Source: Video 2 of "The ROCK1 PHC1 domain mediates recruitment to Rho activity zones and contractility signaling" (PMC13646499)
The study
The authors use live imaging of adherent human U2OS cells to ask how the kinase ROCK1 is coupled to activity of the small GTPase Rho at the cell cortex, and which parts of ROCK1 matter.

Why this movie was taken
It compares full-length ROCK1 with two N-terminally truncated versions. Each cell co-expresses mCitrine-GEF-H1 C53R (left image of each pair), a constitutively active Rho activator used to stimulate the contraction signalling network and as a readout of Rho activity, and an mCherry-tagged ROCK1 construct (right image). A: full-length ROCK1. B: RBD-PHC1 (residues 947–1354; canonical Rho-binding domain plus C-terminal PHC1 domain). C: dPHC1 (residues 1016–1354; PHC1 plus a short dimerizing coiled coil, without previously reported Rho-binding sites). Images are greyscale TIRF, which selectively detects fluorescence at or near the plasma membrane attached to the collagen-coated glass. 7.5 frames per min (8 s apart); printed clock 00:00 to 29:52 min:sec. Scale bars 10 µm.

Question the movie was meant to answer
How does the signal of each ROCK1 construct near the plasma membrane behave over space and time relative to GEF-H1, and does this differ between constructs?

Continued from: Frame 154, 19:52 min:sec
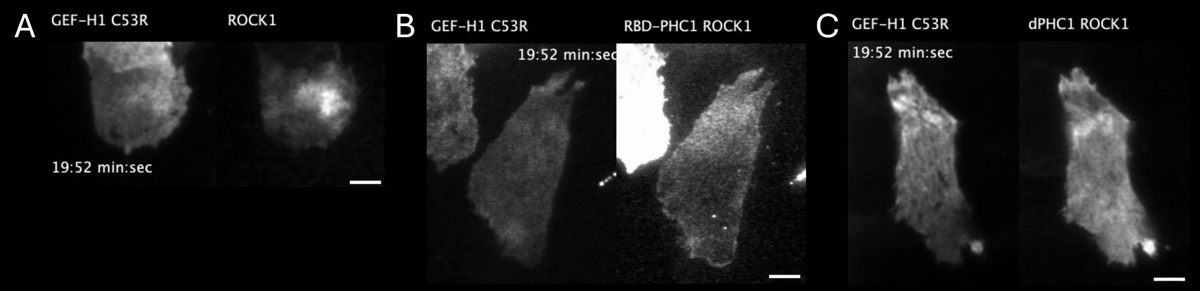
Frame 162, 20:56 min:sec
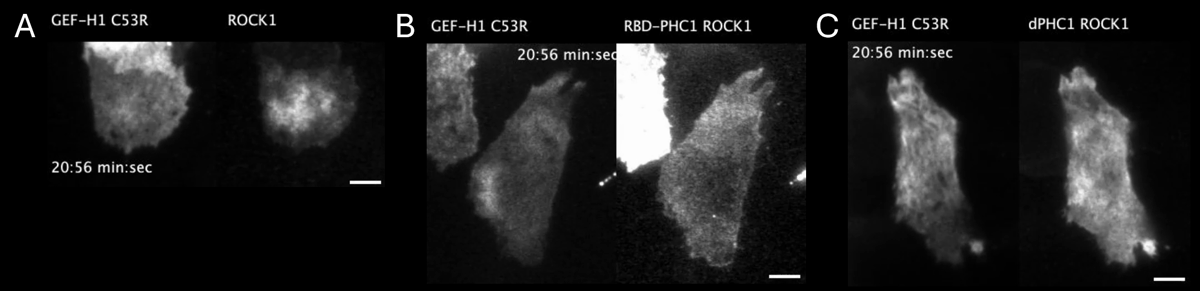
Full-length ROCK1 now spreads by two routes at once. As its first focus peaks near 20:00–20:16, ROCK1 ignites separately at the opposite flank, and the two patches join across the centre by 20:32–20:48. The original side then clears, leaving ROCK1 mainly from the centre to the second flank at 20:56. The gap between the patches argues against one continuous front; probably the far cortex had recovered enough to fire by itself. GEF-H1 rises at the far flank in step with ROCK1 and by about 80% in the centre, where it is already fading at 20:56. Merging wave fragments are known in cells with raised GEF-H1 activity (PMC7710677).

In the RBD-PHC1 cell, the wave now runs the other way: GEF-H1 ignites toward the broad end by 20:00, forms an arc with the flank by 20:16, then keeps only its flank patch. RBD-PHC1 follows in the same order, rising by up to three-quarters at the broad end by 20:40 and about doubling along the flank by 20:56, its clearest response. A signal that reverses direction with GEF-H1 must follow the activity rather than a fixed feature of the cell.

In the dPHC1 cell, the upper arc fades while mid-body GEF-H1 and dPHC1 begin to rise together, a new burst about 2.5 minutes after the last onset. The tail again retains dPHC1 with little GEF-H1.

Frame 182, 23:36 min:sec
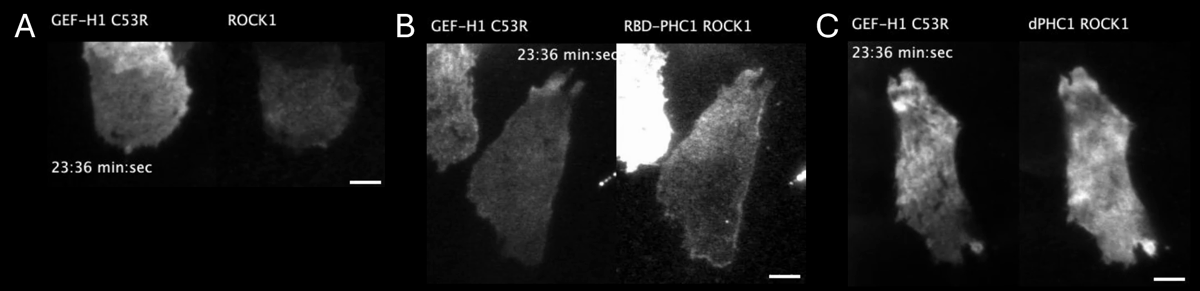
Full-length ROCK1 switches off across the membrane and then makes weak attempts to restart. The large patch collapses to a small remnant near the second flank by 21:20 and is gone by 21:52, so release takes under a minute. After a quiet spell, a faint strip appears along that same flank at 23:12. It fades, leaving only a dim focus farther along at 23:36. GEF-H1 stays nearly even, so these probably resemble the earlier subthreshold foci, with amplification still held back by residual inhibition.

In the RBD-PHC1 cell, GEF-H1 leaves the flank by about 21:36; activity beneath the finger base at 21:20 tightens into a spot in the upper body by 21:52 and has largely faded by 22:16. RBD-PHC1 drains from the flank and broad end behind GEF-H1, taking until after 22:00, and strengthens only faintly and broadly around the upper-body spot.

In the dPHC1 cell, both proteins form upper mid-body patches around 21:52, then flatten by 22:40, dPHC1 remaining broadly distributed. GEF-H1 later brightens sharply near the narrow upper end while dPHC1 stays low there, again suggesting that GEF-H1 accumulation alone does not set dPHC1 binding.

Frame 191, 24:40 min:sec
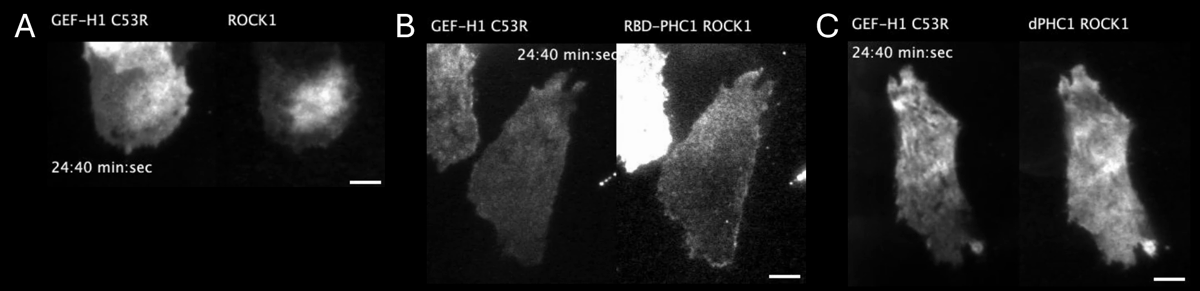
Full-length ROCK1 ignites again, about five minutes after the onset of its last main wave. ROCK1 is still faint and mottled at 23:52, gathers into a focus between centre and flank by 24:08 with a weaker patch nearer the lower margin, then brightens steeply and extends across the centre into a broad band by 24:40. The focus arises on the side away from the earlier dim spot, which faded without seeding it, so probably each cortical region must recover for itself before amplification can escape inhibition. GEF-H1 forms a lower-contrast patch in the same region, clear by 24:24–24:40, while the outline holds steady.

In the dPHC1 cell, GEF-H1 strengthens in the mid-body from about 23:50 and dPHC1 forms a matching oblique band that softens by 24:40. Both rise by roughly 80% over the preceding trough by 24:24, one of this cell's strongest bursts, so late in the recording the circuit has not run down. The narrow upper end keeps bright GEF-H1 with little dPHC1.

In the RBD-PHC1 cell, GEF-H1 is quiet; RBD-PHC1 is low along the flank and broad end but keeps its finger-end enrichment, so that pool probably does not depend on these bursts.

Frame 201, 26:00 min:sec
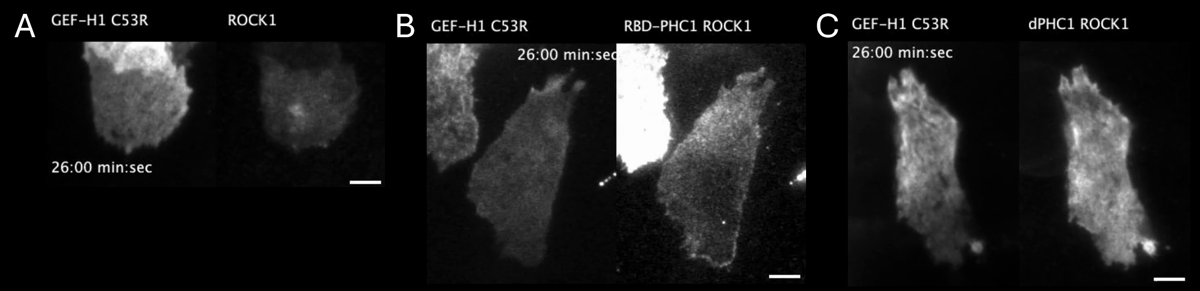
Full-length ROCK1 peaks and then shuts down, but this wave stops before it crosses the cell. ROCK1 fills the band from the initiating flank to the centre by 24:56–25:04. It then clears from that flank first, retreating to a central patch by 25:36 and a faint remnant slightly beyond the centre by 26:00. Earlier waves reached the opposite flank; here that cortex brightens only diffusely, probably because residual inhibition kept it from igniting. In the central patch GEF-H1 has lost more than half of its rise by 25:44 while ROCK1 is still bright, so ROCK1 trails by about 10 s as before.

In the RBD-PHC1 cell, GEF-H1 fires beneath the finger base, peaks near 25:20 and fades. RBD-PHC1 looks slightly stronger there around 25:20–25:36, again without a distinct patch, so its recruitment at this end remains weak at best.

In the dPHC1 cell, the mid-body burst dissolves in both proteins by about 25:20–25:36. dPHC1 stays broad, and both are somewhat stronger along one upper flank by 26:00.

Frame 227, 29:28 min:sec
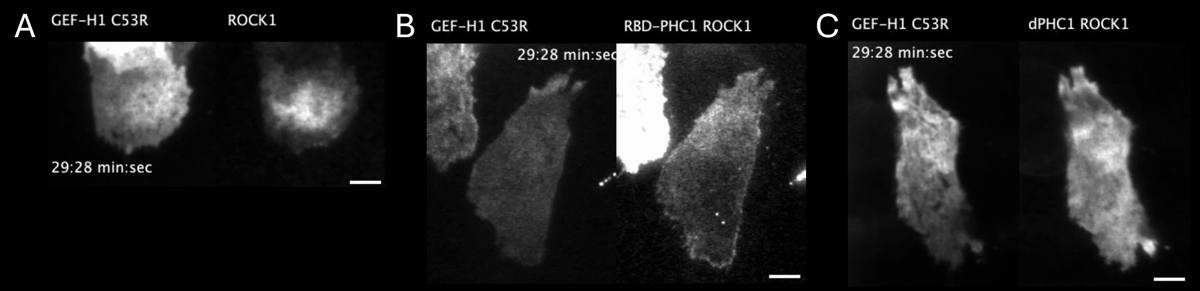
Full-length ROCK1 fires a last large pulse, this time from a weak site that does not die out. The old remnant is gone by 26:32. By 27:12 ROCK1 gathers faintly along the flank the previous wave failed to reach. It stays there, barely spreading, until about 28:16, while a dim central focus at 27:44 comes and goes. By 28:56 ROCK1 pushes inward, and by 29:28 it fills the centre brightly with the outline unchanged. This slow smoulder and fast expansion suggests that the neighbouring cortex had to recover from inhibition first. GEF-H1 brightens in the same region at 29:28, nearly five minutes after the last onset.

In the dPHC1 cell, both proteins burst in the upper mid-body at 26:32, shift toward one flank, subside, and burst again near 28:56, about 2.4 minutes later. By 29:28 dPHC1 lies higher in the body.

In the RBD-PHC1 cell, GEF-H1 arcs beneath the finger base, tightens at the shoulder by 27:12, fades, then refires around 28:56. RBD-PHC1 keeps its diffuse enrichment without a distinct match.

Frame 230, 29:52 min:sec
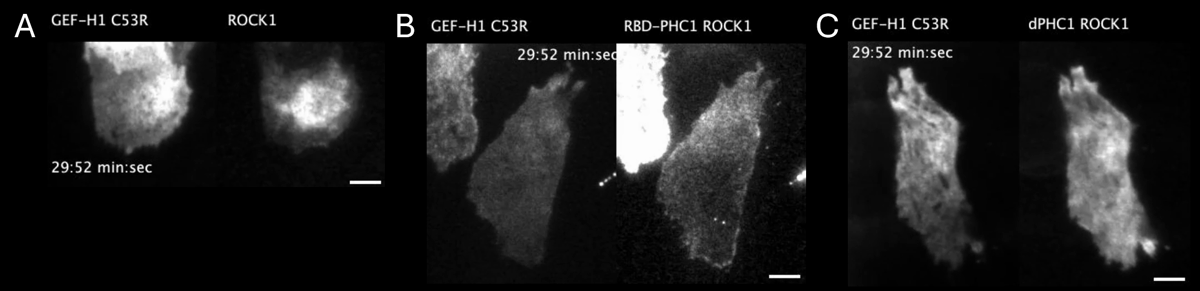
Full-length ROCK1 is still spreading when the recording ends, now from the centre toward the opposite flank. ROCK1 brightens there steadily from 29:36 to 29:52, while the narrow arm toward the initiating flank shrinks, so recruitment ahead and release behind have begun again. GEF-H1's rise is centred about 4 µm ahead of ROCK1's, toward the far side, a spatial version of the lag expected if ROCK1 binds downstream of Rho. The outline is steady.

In the dPHC1 cell, the upper-flank dPHC1 patch fades by 29:44, and dPHC1 remains in the upper mid-body, where GEF-H1 is also raised. The narrow upper end again has bright GEF-H1 with little dPHC1.

In the RBD-PHC1 cell, GEF-H1 rises faintly at the finger-base shoulder; RBD-PHC1 keeps its diffuse enrichment without a distinct match.

Across these single cells, all three constructs follow GEF-H1 activity. dPHC1 needs neither the kinase nor the canonical Rho-binding domain to do so. RBD-PHC1 followed the waves along the flank and broad end, later than GEF-H1, but hardly responded at the finger base. Direct Rho binding remains untested here.

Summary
GEF-H1 loads Rho with GTP. Active Rho draws in more GEF-H1 and effectors such as ROCK1, and slower inhibition, known from earlier work to depend on myosin (PMC7710677), ends each burst. These U2OS cells cycle this way for 30 minutes within nearly fixed outlines.

Full-length ROCK1 and GEF-H1 leave an opening central patch together by about 00:56. ROCK1 then pulses with onsets near 03:52, 06:40, 11:00, 15:44, 18:56, 24:08 and 28:00–28:56, some three to five minutes apart. Several pulses travel: recruitment and release edges cross at roughly 25–40 µm per minute. In the same region GEF-H1 rises about 1.5- to 2.5-fold, and ROCK1 about 3- to 5-fold.

The dPHC1 cell bursts about every 2–3.5 minutes throughout. dPHC1 rises and falls with mid-body GEF-H1 by similar fractions, and keeps a steady pool in the tail.

In the RBD-PHC1 cell, GEF-H1 waves run between flank and broad end near 01:00–02:00, 06:00, 08:00, 11:30, 15:30 and 20:30. RBD-PHC1 follows these, later and more diffusely, but hardly follows the bursts at the finger base. At 29:52 full-length ROCK1 is again crossing the cell.

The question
The movie answers it largely: all three constructs follow GEF-H1 in space and time. Local changes correlate at r of about 0.9 for full-length ROCK1 and 0.85 for dPHC1, and at about 0.5 for RBD-PHC1 over the whole cell but near 0.9 where its waves run. Full-length ROCK1 and dPHC1 trail GEF-H1 by roughly 5 s, less than one frame; RBD-PHC1 trails by 16–24 s. Full-length ROCK1 has much the highest contrast. RBD-PHC1 is grainy and bleaches, which hides it by eye, but at 20:00–20:56 it even reverses direction with GEF-H1. Plain mCherry in another movie of the paper shows no such correlation, so thickness or leaking signal is an unlikely cause. dPHC1 needs neither the kinase nor the canonical Rho-binding domain. It could pair with endogenous ROCK, but a version without known dimerizing motifs also follows GEF-H1 in a companion movie. Direct Rho binding is not shown, and one cell per construct cannot rank them.

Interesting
1. Full-length ROCK1 and dPHC1 rise almost with GEF-H1 but fade about 10 s later, and RBD-PHC1 lags further. In a companion movie a Rho sensor shows no lag behind GEF-H1. ROCK1 may unbind slowly or hold a partner besides Rho. The order is fairly sure; the short lags are near the 8 s frame interval. Test with faster imaging, photobleaching and a Rho sensor in the same cell.

2. GEF-H1 alone does not set binding. RBD-PHC1 changes by nearly the same fraction as GEF-H1 at the flank and broad end, but about four times less at the finger base, where it is always enriched. dPHC1 stays low at the narrow upper end where GEF-H1 is bright (14:48, 23:36, 29:52), yet occupies the tail. The C-terminus may also sense lipids or cortical myosin, or GEF-H1 may be held there without active Rho. The pattern is clear, its cause uncertain. Test with a membrane marker, Rho inhibition and PHC1 point mutants.

3. Full-length ROCK1 foci sometimes die (09:44, 10:32, 23:12–23:36) while others spread, suggesting a firing threshold set by residual inhibition. Moderately sure. Test with graded, local optogenetic Rho activation at different times after a pulse, with and without myosin inhibition.

